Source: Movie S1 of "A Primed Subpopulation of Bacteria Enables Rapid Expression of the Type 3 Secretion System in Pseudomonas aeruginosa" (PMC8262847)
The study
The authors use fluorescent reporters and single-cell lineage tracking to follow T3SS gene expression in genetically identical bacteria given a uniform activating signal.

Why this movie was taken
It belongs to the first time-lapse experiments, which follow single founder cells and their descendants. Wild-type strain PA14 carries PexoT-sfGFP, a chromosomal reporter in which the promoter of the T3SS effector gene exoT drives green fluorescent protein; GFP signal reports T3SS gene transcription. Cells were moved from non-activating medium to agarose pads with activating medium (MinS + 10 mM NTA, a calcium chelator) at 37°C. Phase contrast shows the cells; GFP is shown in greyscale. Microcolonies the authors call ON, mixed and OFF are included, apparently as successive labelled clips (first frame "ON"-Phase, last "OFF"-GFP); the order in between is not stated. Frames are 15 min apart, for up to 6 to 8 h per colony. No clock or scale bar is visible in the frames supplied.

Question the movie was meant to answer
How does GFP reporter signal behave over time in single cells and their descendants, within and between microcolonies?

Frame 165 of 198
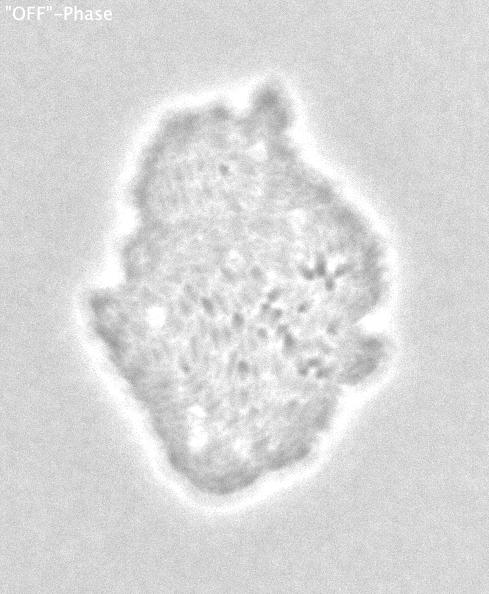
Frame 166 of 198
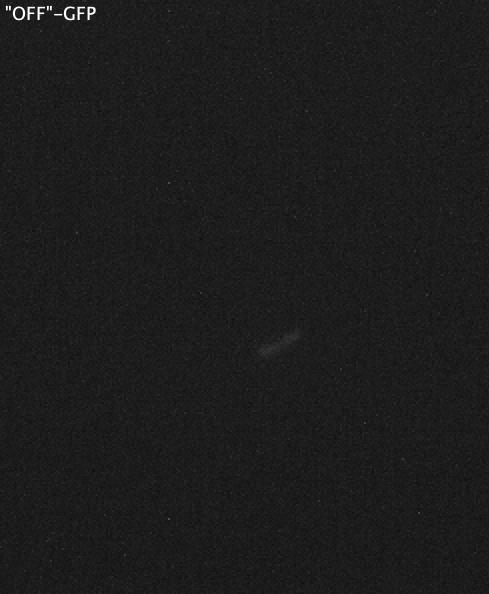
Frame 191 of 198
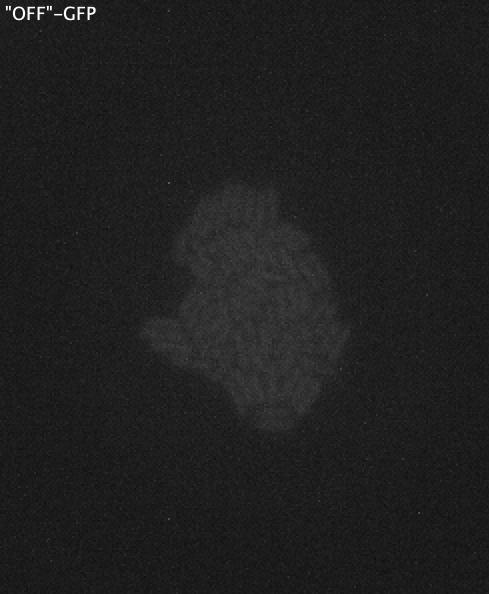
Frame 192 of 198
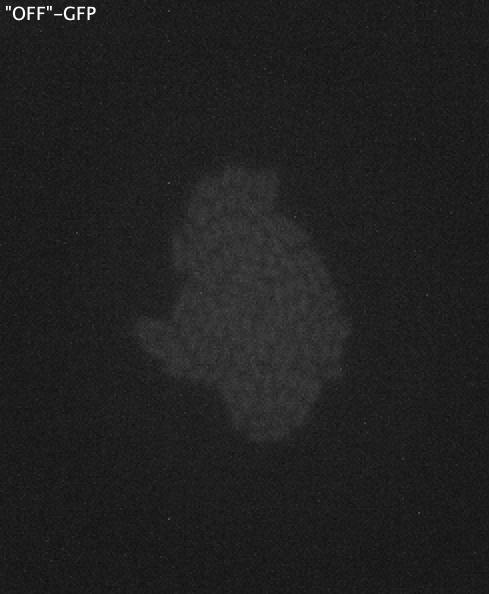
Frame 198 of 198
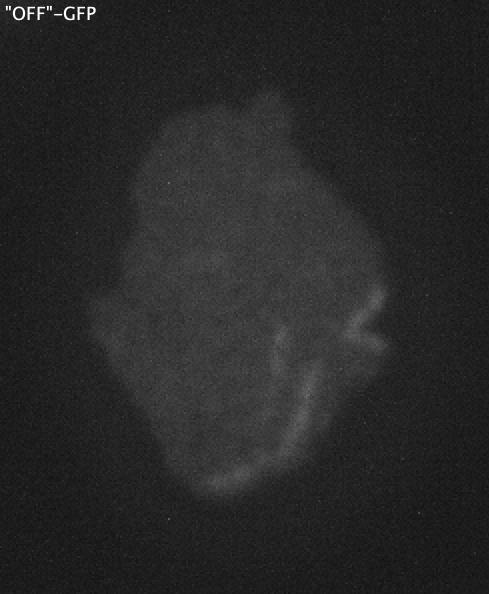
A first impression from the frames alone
The OFF label hides rare activation after more than five silent generations. Seen: every resolvable cell stays near baseline to about 6.5 h. From about 7 h, files of rods rise above an otherwise even colony and brighten through 8 h while the colony grows. Narrow files in a dim crowded colony are hard to explain by stacking alone. Inference: the off state is metastable, so the label depends on when observation stops. Because sfGFP must accumulate and mature, the switch probably came a division or so earlier.

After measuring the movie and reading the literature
Some "OFF" bacteria switch on late
In the one colony labelled OFF that was filmed past six hours, a few narrow chains of cells begin to glow at about seven to seven and a half hours after the activating signal for a virulence system.

What could not be tested comes first. There is no z-stack, no ExsA reporter in this strain, no dark control strain filmed to 8 h, and only one OFF colony filmed past 6 h. The finding is therefore 1 of 1 colony, with four file groups, and it gives neither a rate nor a cause.

What is seen is clear. The Pseudomonas aeruginosa colony labelled OFF is even until about 7 h after the activating signal. Narrow files then brighten at the rim notch, along the flank, at the bottom and in the interior. The brightest rod-shaped strip rises from about 1.2 times the colony median up to 7.0 h to 1.36-1.40 at 7.25 h, 1.54-1.60 at 7.5 h and 1.83-1.92 at 8 h. The same filter gives at most 1.42 in the non-activating movie and 1.35 in the other OFF colony, which ends at 6 h. So 7.5-8 h is beyond every control, while 7.0-7.25 h is supported only because later files grow from the same spots.

Stacking is the main rival, since the colony becomes multilayered at this time. GFP does not follow phase density, and thin files near double brightness are hard to get from thickness alone, but sections would be needed to close it.

The likely biology is late de novo activation inherited by daughters. In the authors' dual-reporter strain ExsA precedes exoT-driven GFP by about 89 min. One other OFF colony shows an ExsA-RFP file rising at 5.75-6 h, although a stricter test missed it. These fit together but come from different colonies, so the mechanism here is inferred.

Most of this is known from the paper. OFF means under 5% ON at 6 h; unprimed founders supply 52.4% of ON cells by then; a few OFF colonies in Fig 3C already have a small ON fraction. What remains is that the example OFF colony, drawn flat to 6 h in Fig 2, lights up partly afterwards, to 2.6-6.2% of its area by 8 h depending on threshold. That range straddles the 5% cut-off, which counts cells and not area, so I cannot say whether it would still be scored OFF.

The label therefore does depend on when it is read, in this one colony, but 'hides' overstates it. Approximate backtracking hints that some late files share ancestry; with large tracking error and no null, I give that reading 10%. Filming dual-reporter OFF colonies beyond 8 h in a confined monolayer would settle both points.

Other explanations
1) Stacking, thickness or focus as the whole cause (about 8%). For: multilayering and blur begin at about 7 h, the same time, and whole-colony GFP rises. Against: narrow files near 2x, uncorrelated with phase, growing from the same places. Needs a z-stack, not available.
2) Weak basal GFP or texture mistaken for activation (about 3% for 7.5-8 h; not excluded for 7.0-7.25 h). For: the non-activating control reaches 1.42x by bar filter and had 418 and 768 px patches at 1.83x and 1.89x by the pixel test. Against: the same bar filter gives 1.54-1.83x here at 7.5-8 h, and the control patches follow its RFP file (bleed-through or weak basal expression, not separated).
3) Invading ON cells (<1%): no neighbour in the field; the files arise inside the colony.
4) Local environmental trigger (rim, oxygen, crowding), as a contributing cause and so not exclusive with the best explanation (perhaps 15%, inference): three of four groups are on one flank or rim; against, one is interior and the rest of the rim is dark.

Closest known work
PMC8262847 (source, opened): the nearest. Same strain and event class (unprimed founder, de novo ExsA, then exoT), including a few OFF colonies with non-zero ON fractions at 6 h (Fig 3C). What is left as new is only this: the example OFF colony goes on to develop GFP files after 6 h, which the paper does not show or mention in what I read. PMC13251382 (passages read): the follow-up by the same approach; cAMP tunes the primed fraction through a bistable ExsA switch; no late OFF-microcolony case in the passages read. PMC5930308 (passages read): T3SS bistability in infected cells, no lineages. PMC7909444 and PMC4138020 (passages read): Salmonella virulence bistability, a different system.

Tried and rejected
The 1.35x pixel test was dropped as a detector: it gave many hits in dark early frames, hits in file sm003's OFF GFP, and 418 and 768 px patches at 1.83x and 1.89x in the non-activating GFP. The bar filter was then run on the controls: non-activating maximum 1.42x, sm003 OFF 1.35x, and the Mixed clip as positive control 2.07x at 4 h to 3.70x at 6 h; because the robust z is low in the Mixed clip (2.1-3.2) when many cells are lit, ratios are compared. An earlier claim that non-activating RFP files occur 'without comparable GFP' is narrowed: GFP there is weaker but raised and correlated with RFP. The 8-sigma blob test on RFP found nothing; an RFP search first locked on the text label and was redone. Backtracking by optical flow failed or gave no output; block matching is approximate.

